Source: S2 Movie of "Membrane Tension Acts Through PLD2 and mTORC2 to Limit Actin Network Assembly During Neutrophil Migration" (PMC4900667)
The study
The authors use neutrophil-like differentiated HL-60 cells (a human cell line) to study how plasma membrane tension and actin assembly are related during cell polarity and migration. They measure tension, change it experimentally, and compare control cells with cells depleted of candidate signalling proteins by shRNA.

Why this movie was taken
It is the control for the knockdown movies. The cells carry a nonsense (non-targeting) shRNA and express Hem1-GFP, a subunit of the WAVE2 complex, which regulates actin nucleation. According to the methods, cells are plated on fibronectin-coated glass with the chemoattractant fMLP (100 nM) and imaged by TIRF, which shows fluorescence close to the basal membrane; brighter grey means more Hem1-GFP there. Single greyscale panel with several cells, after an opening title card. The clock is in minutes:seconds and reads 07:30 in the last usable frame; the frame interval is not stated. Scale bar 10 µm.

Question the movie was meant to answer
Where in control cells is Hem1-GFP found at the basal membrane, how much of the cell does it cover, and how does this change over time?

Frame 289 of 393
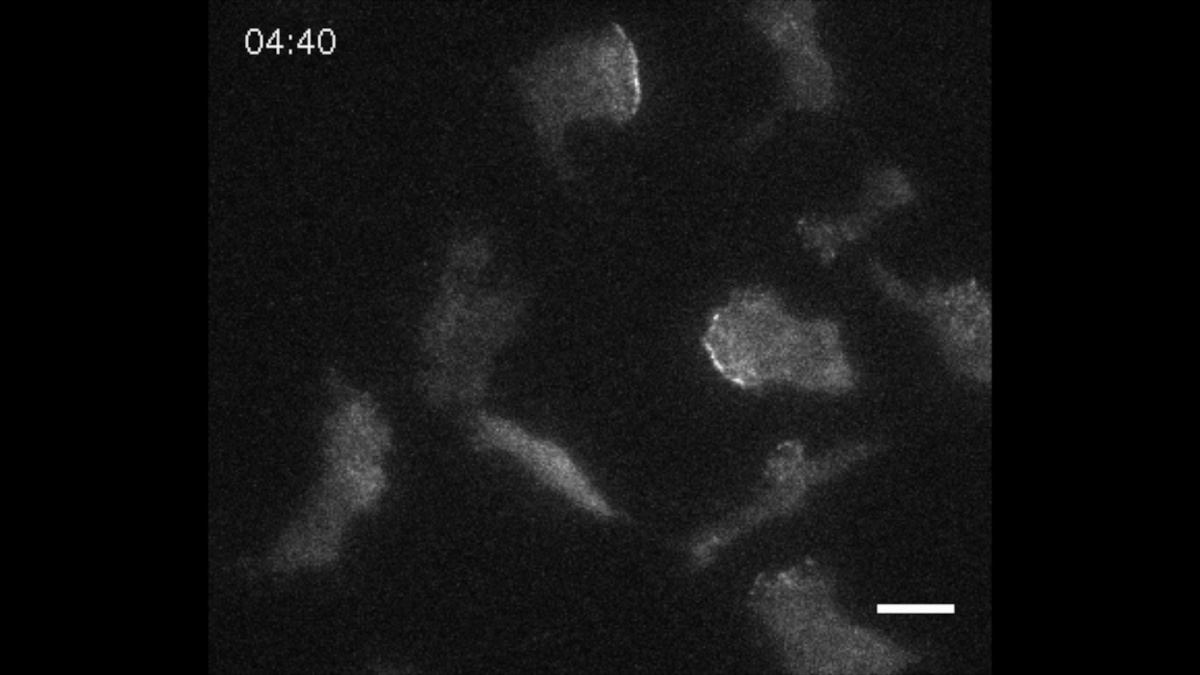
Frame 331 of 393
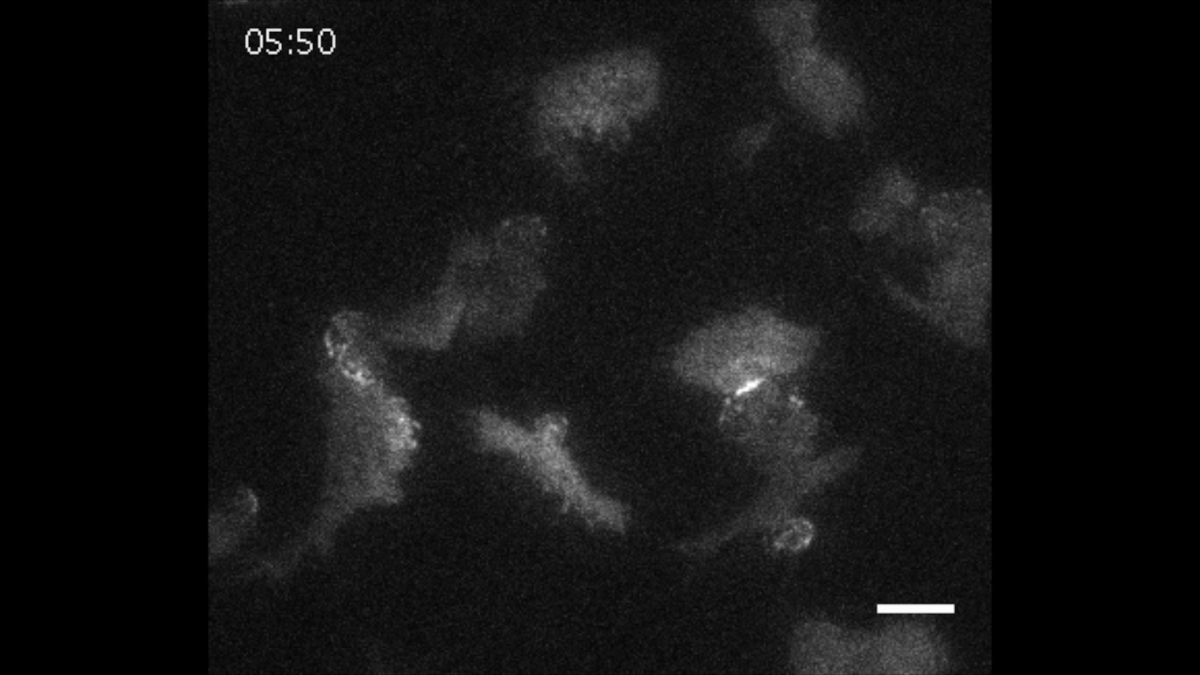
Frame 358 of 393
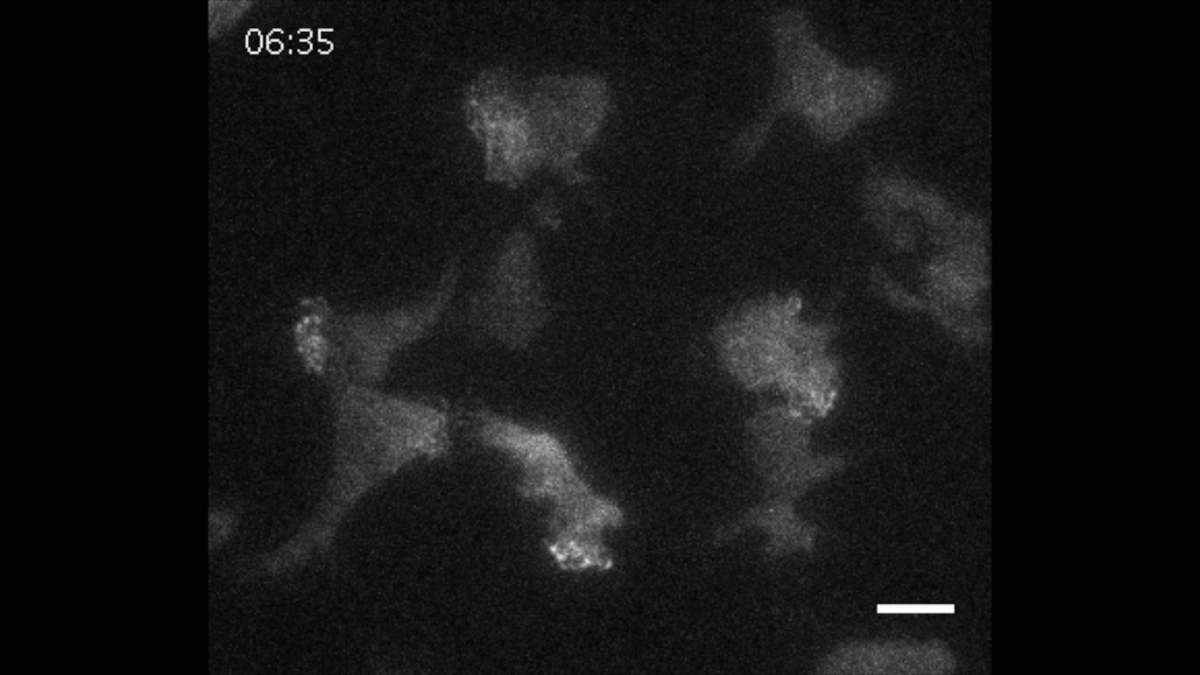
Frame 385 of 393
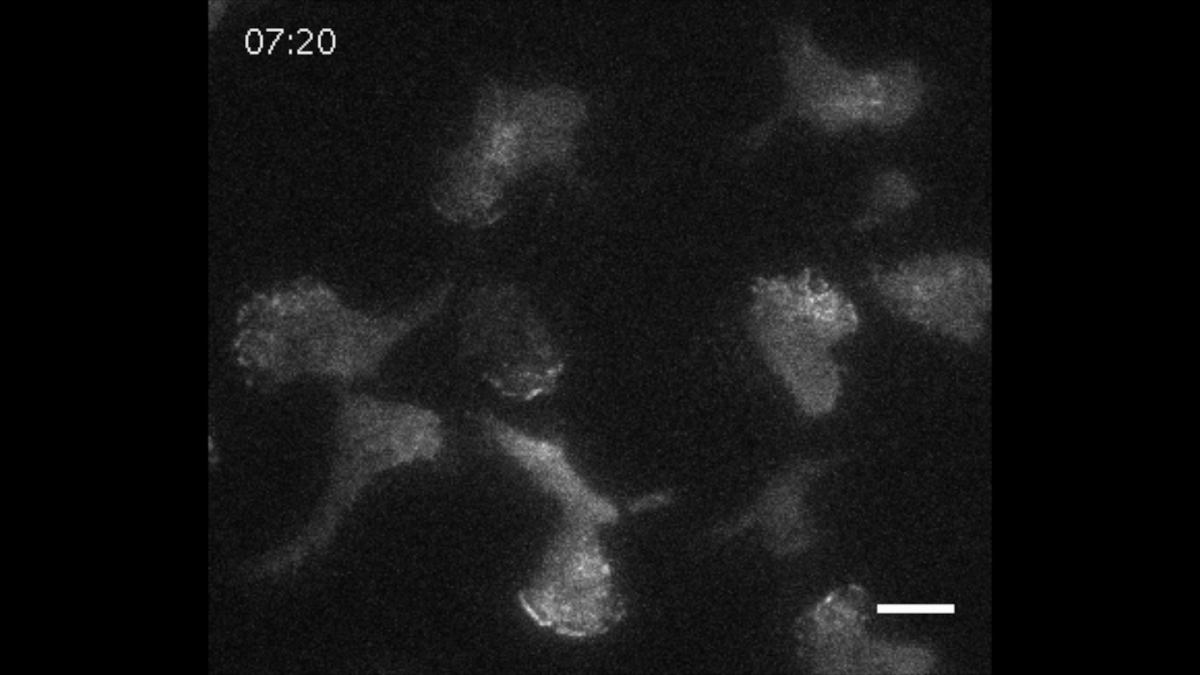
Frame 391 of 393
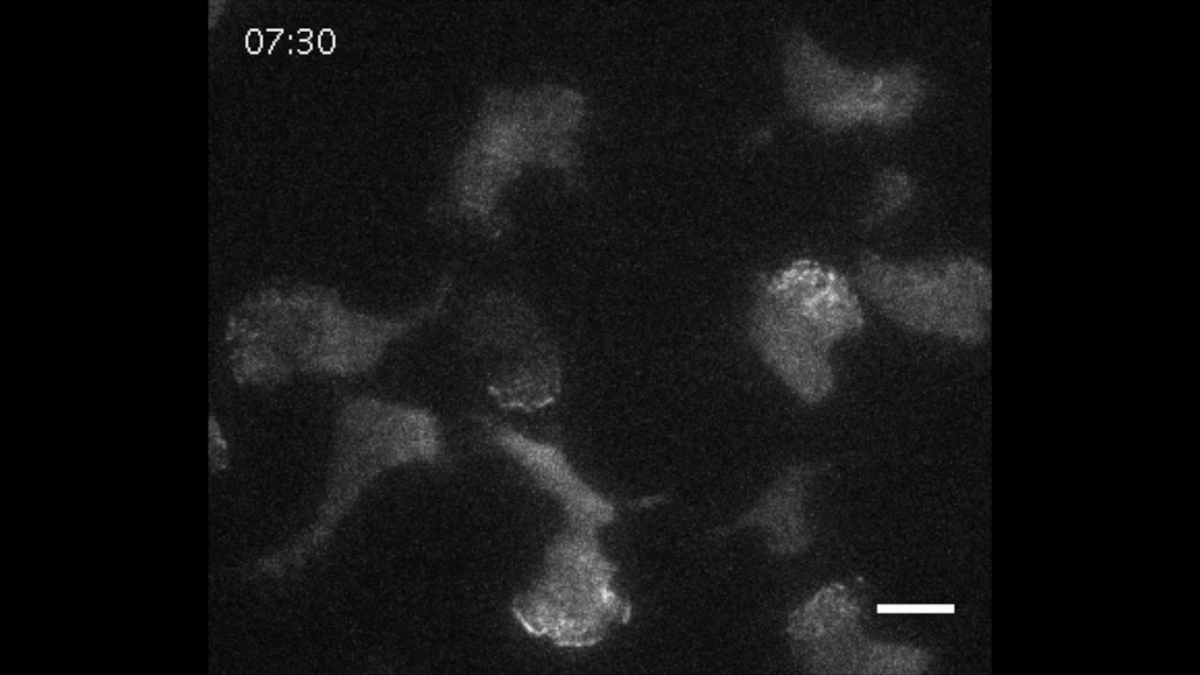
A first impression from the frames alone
Dense straight Hem1-GFP line forms at a cell-cell contact, among the brightest structures in the movie. Seen: the thin cell's bud carries its own arc as it nears the neighbour (05:20-05:35). By 05:50 a short, dense, straight line lies exactly at the contact, persists at 05:55, and has gone as a line by 06:15. It appears brighter and more compact than most free-edge arcs. Known: WAVE complex at free fronts usually appears as travelling arcs or spots. Inference: contact may locally stimulate or stall WAVE2 recruitment, for example by holding the edge still or by curving the membrane. Simple addition of two apposed membranes is the main alternative. A line clearly brighter than the sum of both cells' free arcs would be unexpected.

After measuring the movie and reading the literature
Bright actin-regulator line forms where two cells touch
In one collision between two neutrophil-like cells, a dense line of the actin regulator WAVE2 appeared at the contact for about 25 seconds, no brighter than roughly one normal front from each cell together; a similar bright bar was seen in 2 of 5 contacts examined.

Untested first: which cell owns the signal, whether membranes are stacked there, and whether contact is the cause. These need two colours, a membrane dye and many collisions.

In this control movie a thin cell puts out a round bud whose edge carries a crisp Hem1-GFP arc. The bud advances on a neighbour whose left-hand front has just gone out. Each image is stored three times, so sampling is one image per 5 s. At 05:45 the arc reaches the neighbour's quiet lower edge, and in that image the arc at the contact becomes a dense bar about 4 µm long. It lasts five images, breaks into spots at 06:10 and is gone at 06:15.

The observation is right with a correction: several free fronts reach the same peak and some broader segments a larger integral, though averaged along its length the bar ranks first.

The test proposed was to compare the bar with both cells' free fronts. Integrated across its width it holds 911-1402 units per length. The bud's arc held a median of 416 and the neighbour's earlier front 569; medians sum to 986 and maxima to 1303. Peak amplitude is below the sum, and the later integrals are widened by signal behind the bar. So the bar is at most about two normal fronts, and stronger stimulation is not supported.

Overlap of existing arcs also fails here: the neighbour's edge had no arc in the three images before contact. Afterwards signal spreads about 3 µm into the neighbour, the last spots lie inside it, and over the next minute it extends a protrusion beside the bud while the bud's arc dies. I infer a second front in the touched cell, prompted by contact or met by chance. A faint spot on the neighbour's edge before contact favours chance; stalling of the bud's front and membrane folding remain open.

Of five contacts examined, chosen by eye, two gave a clear bar: this one and one in the PLD2-knockdown movie, where the bar looks like the arriving cell's own arc. One was unclear in the Rictor movie, one faint and one absent here. Only this event was followed by a new front in the touched cell.

The source paper's passages found by keyword do not mention cell contacts, and Figs 2, 3 and S4 Fig show isolated cells; Fig 4 was not viewed. The paper cites work in which stalled protrusions lose nucleators, which fits the later loss in the bud. The 2007 wave paper could not be opened. WAVE at special membrane shapes is known, so I score a new case of a known kind.

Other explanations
1. The bud's own front stalls or is compressed, and Hem1 accumulates in the bud only. For: the edge halts as the line appears; S4 looks like this. Against: signal grows and ends on the upper cell's side. About 30%.
2. Geometry: folded or stacked membranes in the evanescent field, no extra recruitment. For: no membrane marker; sigma grows from 2-2.5 to 3-5 px. Against: the cells still touch at 343-352 with no line. About 20%.
3. The upper cell's spontaneous new front, at this place by chance (about 20 points inside the 45% above). For: its left front had just gone out (304-316) and a spot preceded contact. Against: timing to one 5-s image.
4. Compression, repeated-frame or saturation artefact: presence in five independent images excludes it as the source; under 2%.
5. Contact stimulates more than two normal fronts: not supported (0.9-1.4 times the sum). About 3%.

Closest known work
Nearest opened: PMC8185649 (opened by keyword only; abstract): the WAVE complex localises to saddle curvature, which may explain sealing of transcellular holes. Same complex, a possible curvature route; the passages returned for contact were only references. Left as new: a transient WAVE2 bar at a collision between leukocytes, seen in 2 of 5 contacts.
PMC4900667 (source, opened by keyword): cites barrier stalling inhibiting nucleation; same cells, no cell contact.
PMC1945041 (Hem-1 wave generator, 2007; tried, not in the open collection): from memory it reports Hem-1 waves going out at barriers; unverified, and it may also describe cell contacts.
PMC7213982 (not opened; abstract): contact following locomotion in Dictyostelium; tail following, no shared WAVE line.
PMC10173786 (not opened; abstract): lamellipodia-like protrusions at epithelial junctions; stable junctions.
PMC10553818, PMC10150694 (not opened): front competition and local inhibition in HL-60 cells.

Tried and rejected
Uniqueness on peak brightness and on integral: rejected. 'Clearly brighter than the sum of both free fronts': rejected, 0.9-1.4 times on integral and below the sum on amplitude. Overlap of two pre-existing arcs: rejected for this event, the upper edge had none at 319-325. Generality: rejected, 2 of 5 contacts clear. Repeated frames: present, harmless. Region-based integral per skeleton length was noisy for small spots and was replaced by line profiles. The box search picked poor positions for bud frame 325 and upper-cell frames 277-280, so medians are used; the fit at 343 hit its width limit (sigma 7) and is not counted as line.

